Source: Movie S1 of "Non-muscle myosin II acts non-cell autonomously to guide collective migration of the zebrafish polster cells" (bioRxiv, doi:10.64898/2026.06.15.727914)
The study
The authors ask what non-muscle myosin II, a motor that generates tension on actin, does in the polster, a group of about two hundred anterior axial mesendoderm cells that migrates together from the embryonic organizer towards the animal pole.

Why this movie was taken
It is the first test, with inhibition throughout the embryo. Tg(-1.8gsc:GFP) embryos were injected at the one-cell stage with mRNA for β-galactosidase (Control), or for dominant-negative (kinase-dead) MLCK or ROCK, kinases that activate myosin II. The three panels, left to right, are Control, DN-MLCK and DN-ROCK, in dorsal view. Green is GFP, which marks the polster but also the axial mesoderm behind it and some endoderm; magenta is H2B-mCherry in nuclei. The white line marks the polster's leading edge at 0 min. Another part shows trajectories of tracked polster nuclei on black; the paper does not explain the track colours. Two-photon imaging, one time point every 2 min for 40 min from 60% epiboly. Scale bar 30 µm (track view).

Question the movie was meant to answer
Does interfering with myosin II activation change how the polster and its individual cells move, and if so, in what way?

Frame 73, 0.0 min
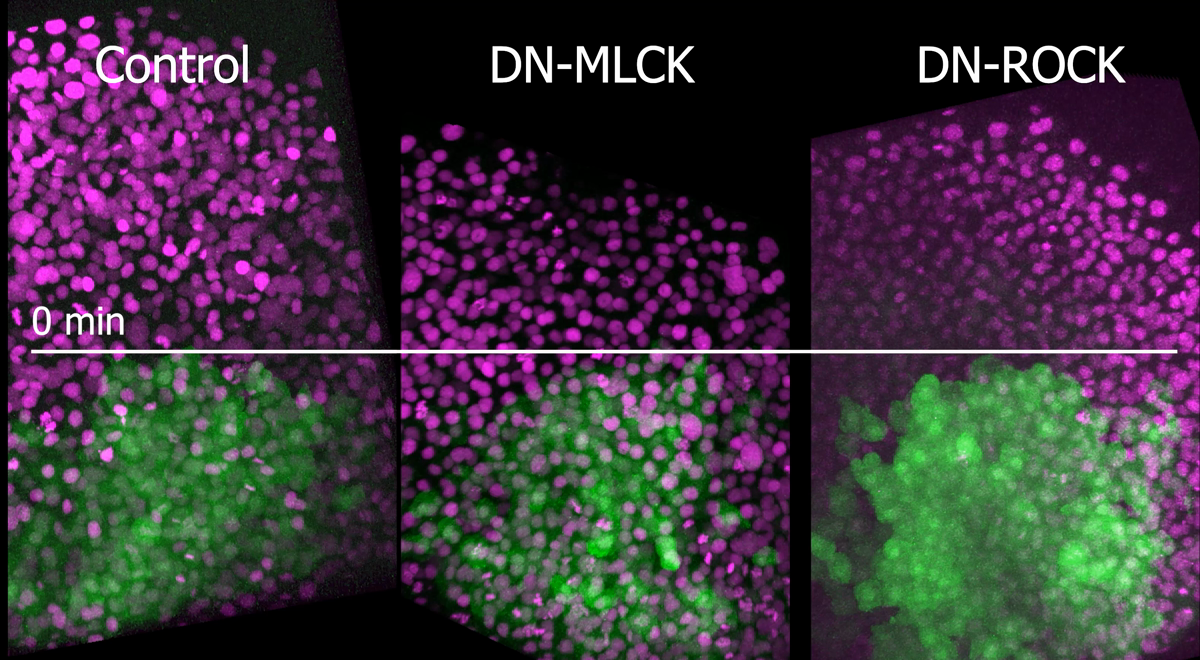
The polster is the leading group of axial mesendoderm, about two hundred cells that have left the organizer and now crawl toward the animal pole beneath the ectoderm, with the axial mesoderm following. Known work shows that these cells advance with actin-rich protrusions while cadherin contacts hold them together and help orient them. Myosin II could serve this by tensing the cortex, retracting the cell rear or transmitting force between neighbours. MLCK phosphorylates its regulatory light chain; ROCK does so too and also restrains the phosphatase that reverses it. The dominant-negative kinases should therefore lower contractility, but in every tissue, so any defect could arise in the polster, its followers or the overlying ectoderm.

At 60% epiboly, all three embryos have a gsc:GFP-positive mesendoderm with its front near the starting line, and GFP-negative nuclei, probably mostly ectodermal, extend ahead of it. Hours of kinase interference have thus not prevented this tissue from being specified or forming a group. In the DN-ROCK embryo, rounded cells bulge from the margin. GFP-positive cells lie apart at the side of both DN groups; these could be loosened polster cells or endoderm. DN-ROCK's stronger GFP reports neither myosin activity nor motility, and one frame cannot reveal speed or direction.

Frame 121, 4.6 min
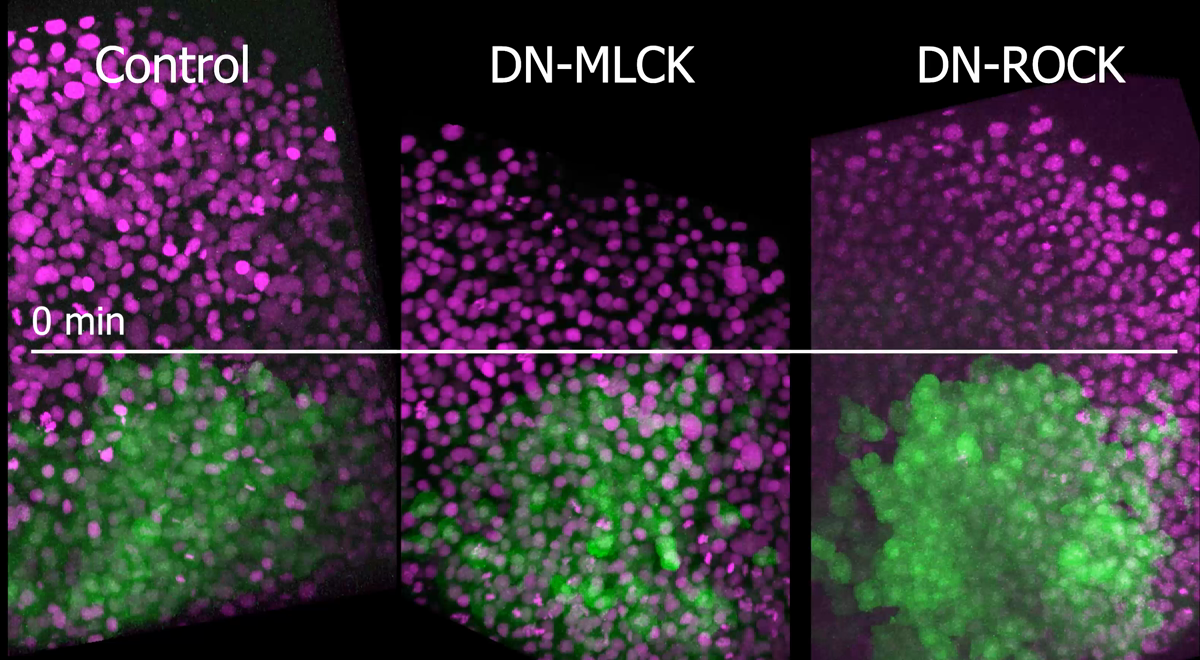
No biological time has passed here: the embryos' own clock still reads 0 min, and every nucleus and every GFP-positive cell at the polster front keeps its position and shape in all three embryos. Even the control polster and the overlying nuclei, which should shift noticeably within a few minutes at this stage, are unchanged, so the movie is probably holding its first time point. The stillness therefore says nothing about stalled migration in the DN-MLCK or DN-ROCK embryos, and the effect of lowering myosin II activation on movement remains untested.

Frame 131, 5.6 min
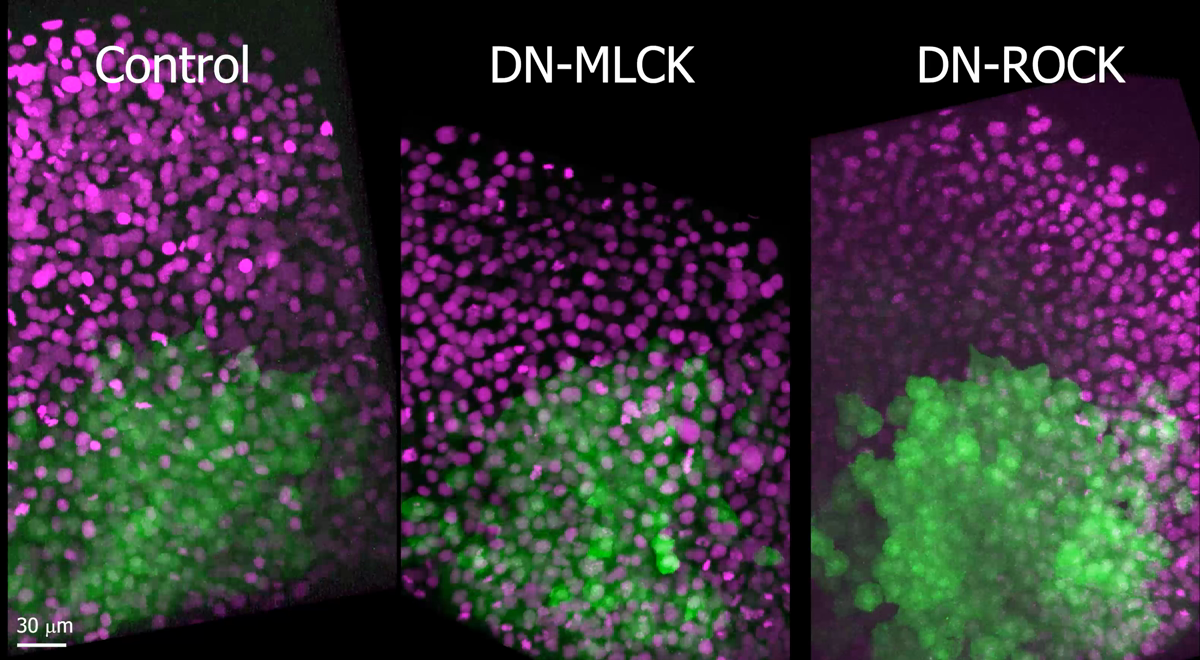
The polster cells are now visibly crawling. In the control, the GFP-positive front has edged toward the animal pole, and one leading cell has extended a pointed process beyond its neighbours. Several bright nuclei ahead of the front hardly moved, so this looks like mesendoderm advancing relative to other tissue, rather than the whole embryo drifting.

The DN-MLCK and DN-ROCK fronts also creep forward, apparently less than the control's tip. In DN-ROCK, the previously lobed front has grown angular projections, so these cells can still make protrusions, probably by actin polymerization, which does not strictly need myosin II. Whether contraction then pulls their bodies forward efficiently is untested. Rounded GFP-positive cells remain at this group's side.

Compact, bar-shaped chromatin in control and DN-MLCK nuclei suggests that mitosis continues. The embryos' clock is hidden and the displacement small, so speeds cannot yet be compared.

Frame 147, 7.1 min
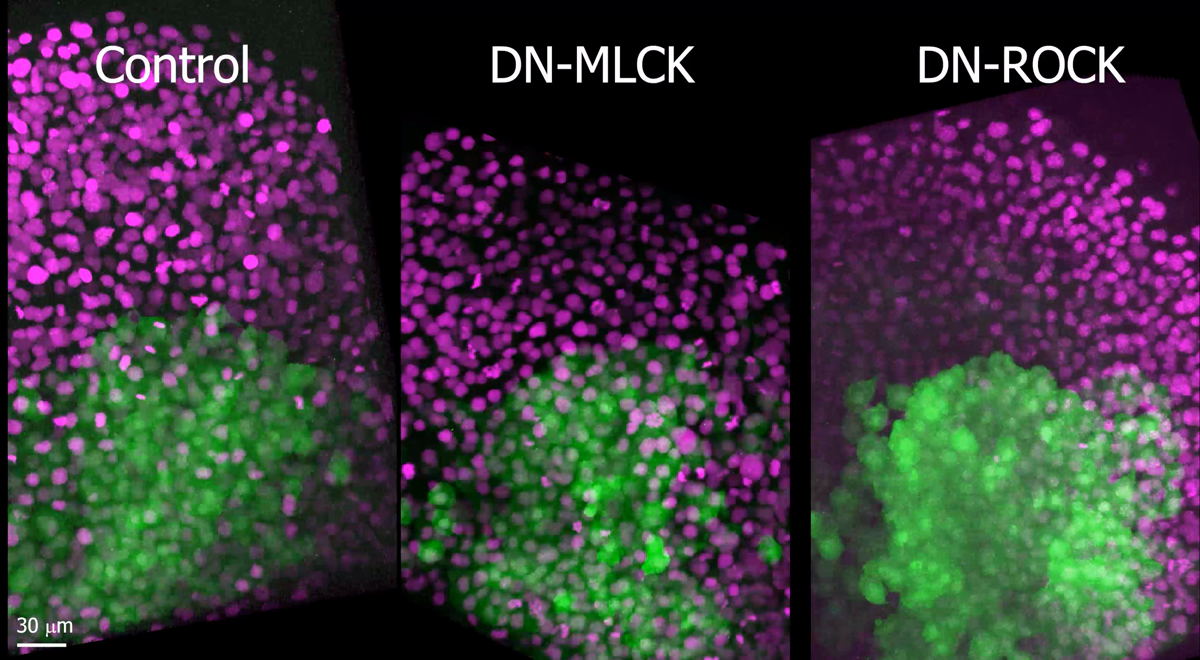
The control polster keeps crawling toward the animal pole as a cohesive sheet. The cells behind the earlier pointed process have come up around it, leaving a fuller, more even front roughly 15 µm further on. The tissue changes in two displayed steps, each spanning about 3.6 min of embryo time, so this is about 2 µm/min.

The DN-MLCK front gains less ground, and the DN-ROCK front barely advances. DN-ROCK cells have also lost the angular projections seen before, and their margin is rounded again. Those protrusions were therefore short-lived and did not bring an obvious advance of the group. One possibility is that low contractility leaves cells able to extend but poor at gaining traction or moving their bodies; retraction is also part of normal protrusion cycling. The loose GFP-positive cells beside this group change shape and shift while staying separate.

Condensed chromatin still appears in DN-MLCK nuclei, so cells keep entering mitosis, but nuclei alone cannot show whether myosin-dependent cytokinesis succeeds.

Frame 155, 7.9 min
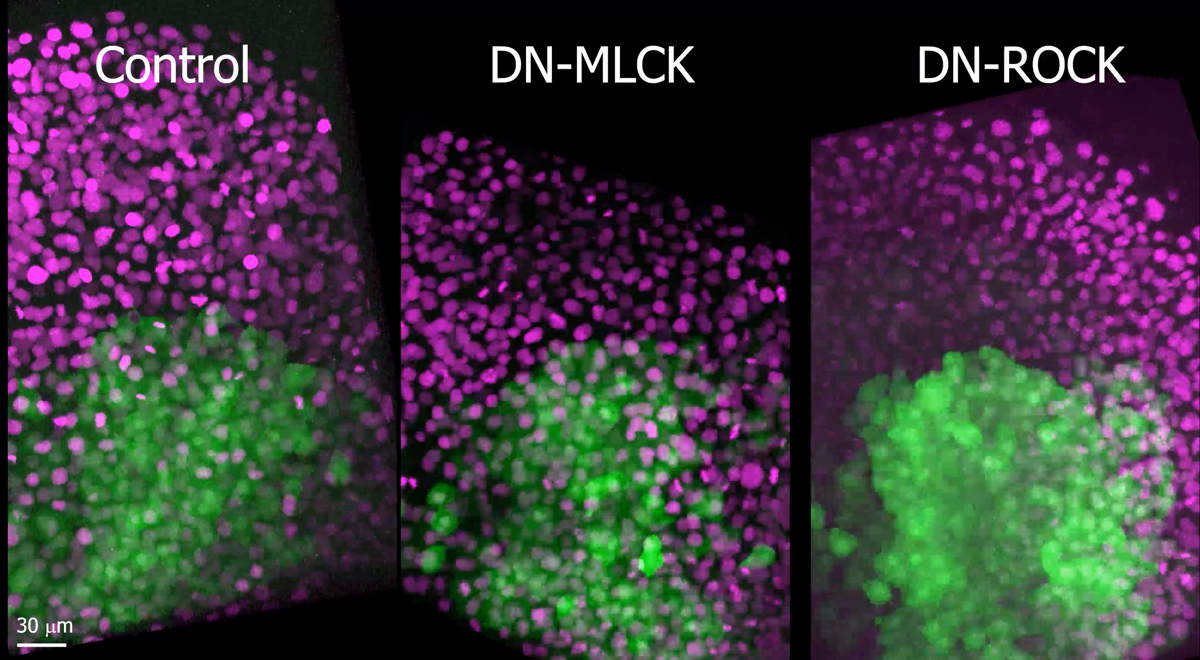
The DN-ROCK cells remain motile and keep changing contacts, although their group gains only a few micrometres toward the animal pole. GFP-positive cells beside the anterior flank, separated from the main group by gaps, now abut or overlap it, and its margin has become more continuous there. Loosening at this edge is therefore at least partly reversible. Cadherin adhesion could be recapturing these cells, or they may simply lie at another depth in the projection. Other GFP-positive cells farther back stay apart.

The DN-MLCK front also creeps forward slightly while neighbouring nuclei rearrange. At its flank, a chromatin plate has split into two bars more than 10 µm apart, consistent with anaphase, so chromosome segregation proceeds with MLCK activity lowered; whether the cell then cleaves is not visible.

The changes come as one step after stillness, so they represent about 3.6 min of embryo time. Every control nucleus is unchanged because that panel has not yet updated; this is not a pause in migration, and speeds cannot be compared across this step.

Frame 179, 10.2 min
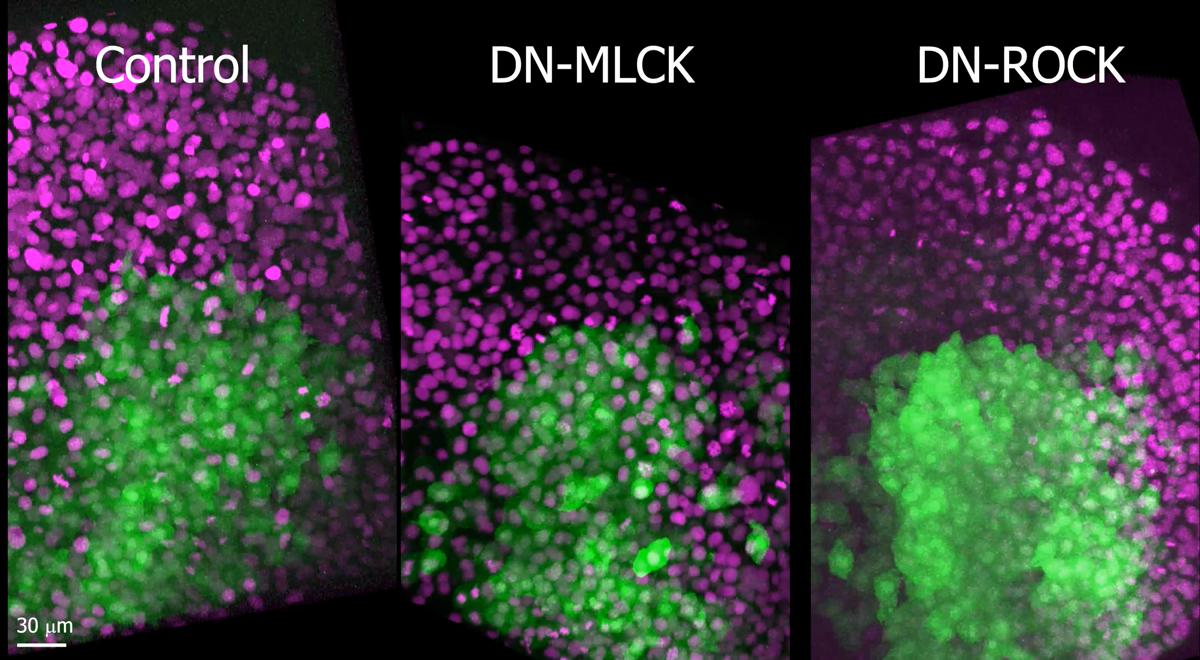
The control polster is advancing fastest, and its leading cells are again extending pointed processes toward the animal pole. The body of its front gains roughly 25 µm over three acquisition steps, including the one missing at 7.9 min, so that apparent pause was a lag in display. A bright nucleus just ahead shifts sideways and slightly back as the front approaches, and most nuclei ahead drift only a few micrometres animalward, so the polster is crawling relative to the tissue over it.

The DN-MLCK and DN-ROCK fronts gain only about 8-13 µm over two steps; per step, this is still roughly half to two-thirds of the control's gain. In the DN-MLCK embryo the overlying nuclei move toward the margin, which opposes the front's progress. DN-ROCK leading cells stay rounded and lobed, perhaps because reduced cortical tension or traction disturbs their polarity, though overlying tissues could contribute. In DN-MLCK, bright GFP-positive cells in and beside the group change shape; these may be endoderm.

Bar-like chromatin within the control polster suggests that some cells divide during migration.

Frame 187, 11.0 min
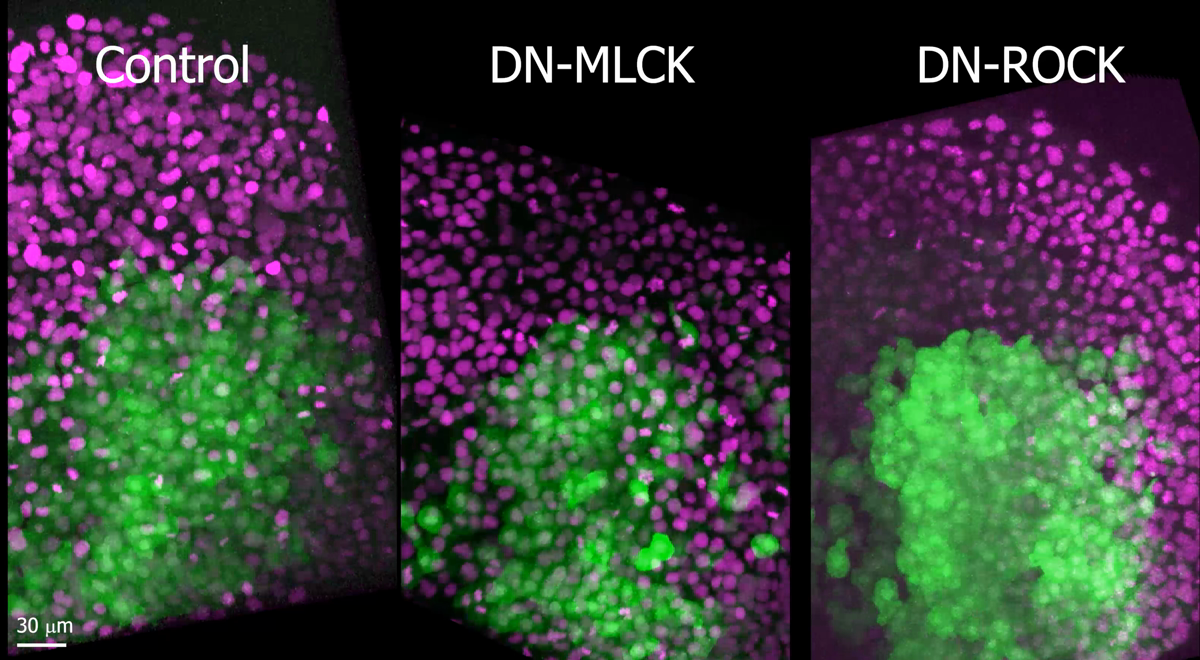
The control polster cells are converting protrusion into body movement. The left-hand pointed process holds its tip almost still while the cells beside it move up about 5 µm, and the narrow process to its right has spread into a broad, weakly GFP-positive lobe. This fits an actin-driven extension that anchors and is then followed by the cell body, a step in which myosin II could pull, though the movie does not show force.

All three embryos update together here, by about 3.6 min, allowing a fairer comparison: the DN-MLCK front gains nearly as much as the control, about 5 µm, and the DN-ROCK front about 3-4 µm. In DN-ROCK, a gap is clearer at the anterior flank where cells had seemed to rejoin, so that contact was unstable or only an overlap in depth. The bright, elongated GFP-positive cells in DN-MLCK become more compact, so they still change shape.

Beside the control polster, condensed chromatin now forms two parallel bars, consistent with anaphase.

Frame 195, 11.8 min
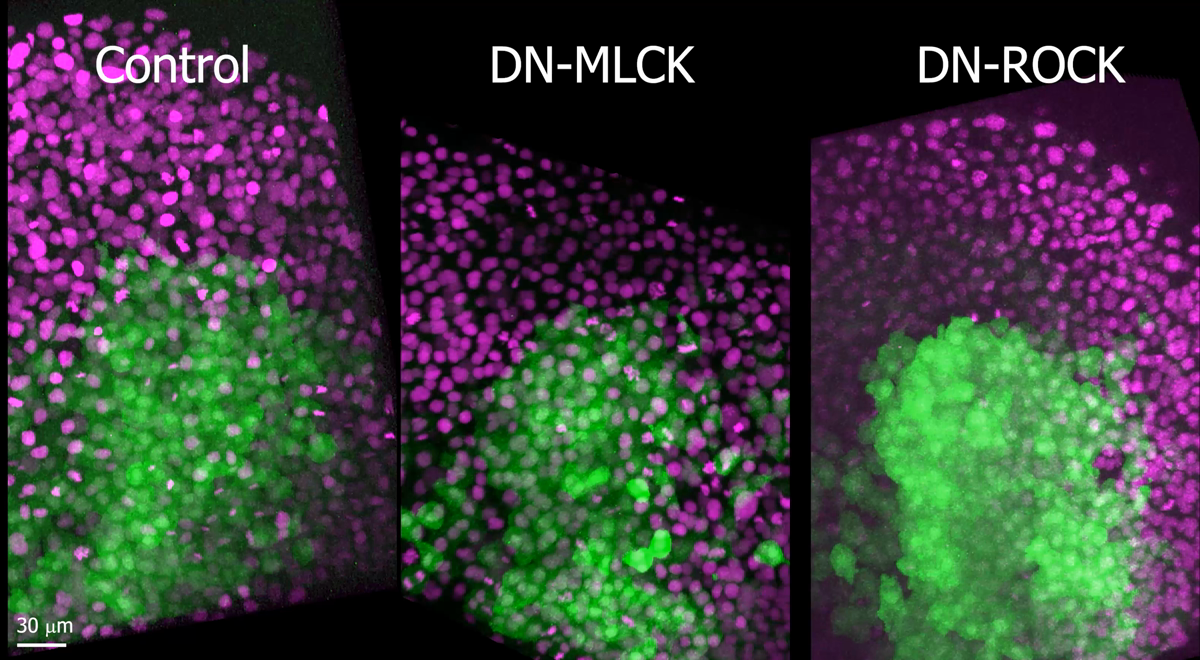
The DN-ROCK polster now makes its clearest advance so far. Its front gains roughly 8 µm toward the animal pole, and the gap at its anterior flank closes or is covered as cells pack there. Reduced ROCK activity therefore has not abolished collective displacement. The GFP-positive cells farther back at its side stay apart and hardly move forward, so the whole embryo has not simply drifted. The jump comes in a single update, about 3.6 min, giving a speed near 2 µm/min for this step. This weakens the earlier impression of a nearly stalled group; progress may be uneven.

The control front gains a similar 8 µm, and its weakly GFP-positive lobe no longer stands out from its neighbours, as expected if the protrusion retracts or the group catches up. So in this step the DN-ROCK group keeps pace. The DN-MLCK front advances about 5 µm. Near its anterior flank, a compact chromatin bar probably marks a cell in metaphase, while bright GFP-positive cells farther back round up or shift, perhaps endoderm.

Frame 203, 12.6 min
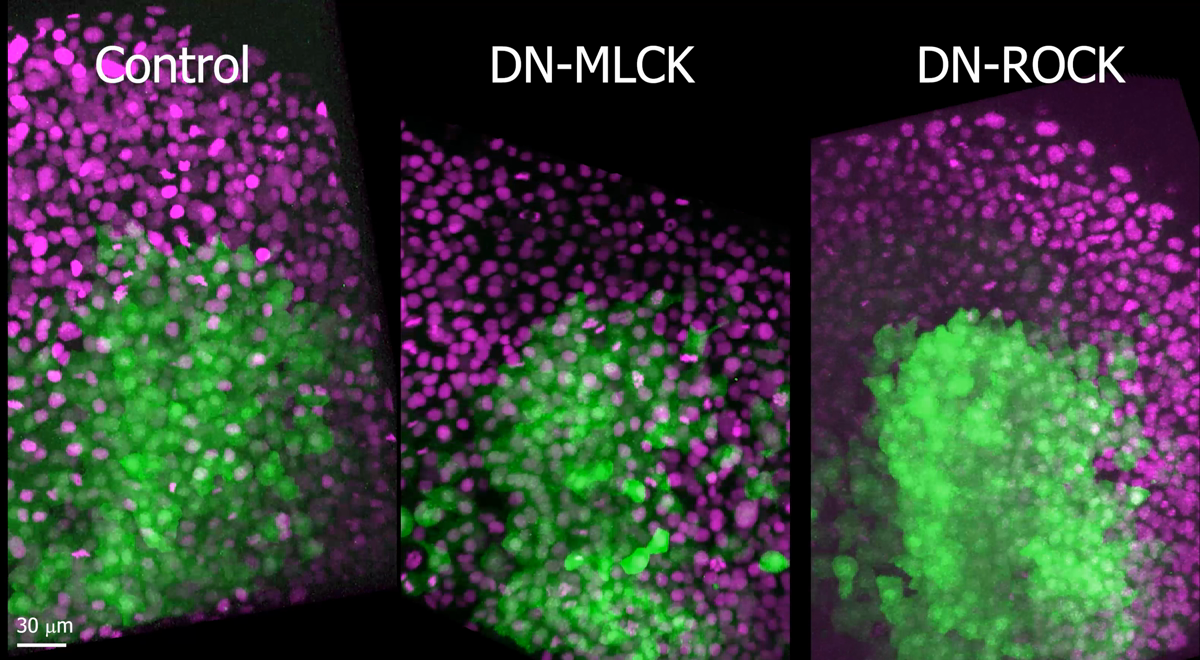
The DN-MLCK polster nearly matches the control in this step, so low MLCK activity leaves its cells able to crawl and polarize. Each front gains roughly 8-10 µm toward the animal pole, while the DN-ROCK front gains about 5 µm or less. All three tissues change in one update, about 3.6 min of embryo time; this weakens the idea of a steady DN-MLCK deficit, though one step cannot settle speed.

Leading cells in DN-MLCK and control now carry pointed processes. At the DN-MLCK flank, a GFP-positive cell extends a thin process obliquely away from the group, perhaps a retraction fibre or a misdirected protrusion. The chromatin bar beside it persists, consistent with continued metaphase, but overlap in depth may make them separate cells.

DN-ROCK cells at the anterior flank have become angular again, so protrusion recurs there with little group advance; the looser cells farther back remain separate.

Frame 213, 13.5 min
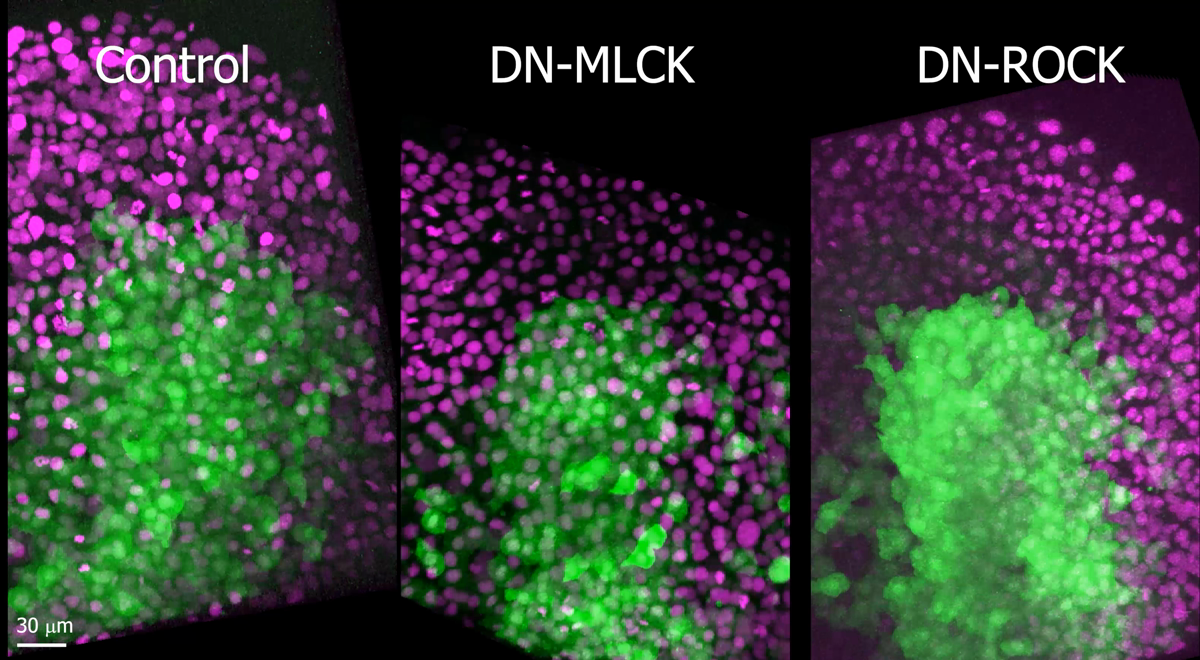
The DN-ROCK polster keeps advancing collectively: over two acquisition steps, about 7 min, the foremost part of its front gains roughly 10-13 µm toward the animal pole, similar to the control's roughly 10 µm. This weakens the 12.6 min impression that its protrusions yield little progress. A thin process now projects from its front and more spiky ones from its flank, where a cell pulls away beside a reopening notch. Actin protrusion thus works with ROCK lowered, but the differing directions suggest weaker alignment or cohesion. One looser cell farther back elongates without advancing.

The DN-MLCK front does not advance and has rounded off, losing its clear points. Nuclei ahead of it move about 5 µm toward the margin, and a large nucleus at its flank more than 10 µm, either by epiboly or because the embryo is turning. Its polster cells may have stopped crawling, or this movement of the surrounding tissue may be cancelling their progress.

Control leaders still carry pointed processes as their front advances.

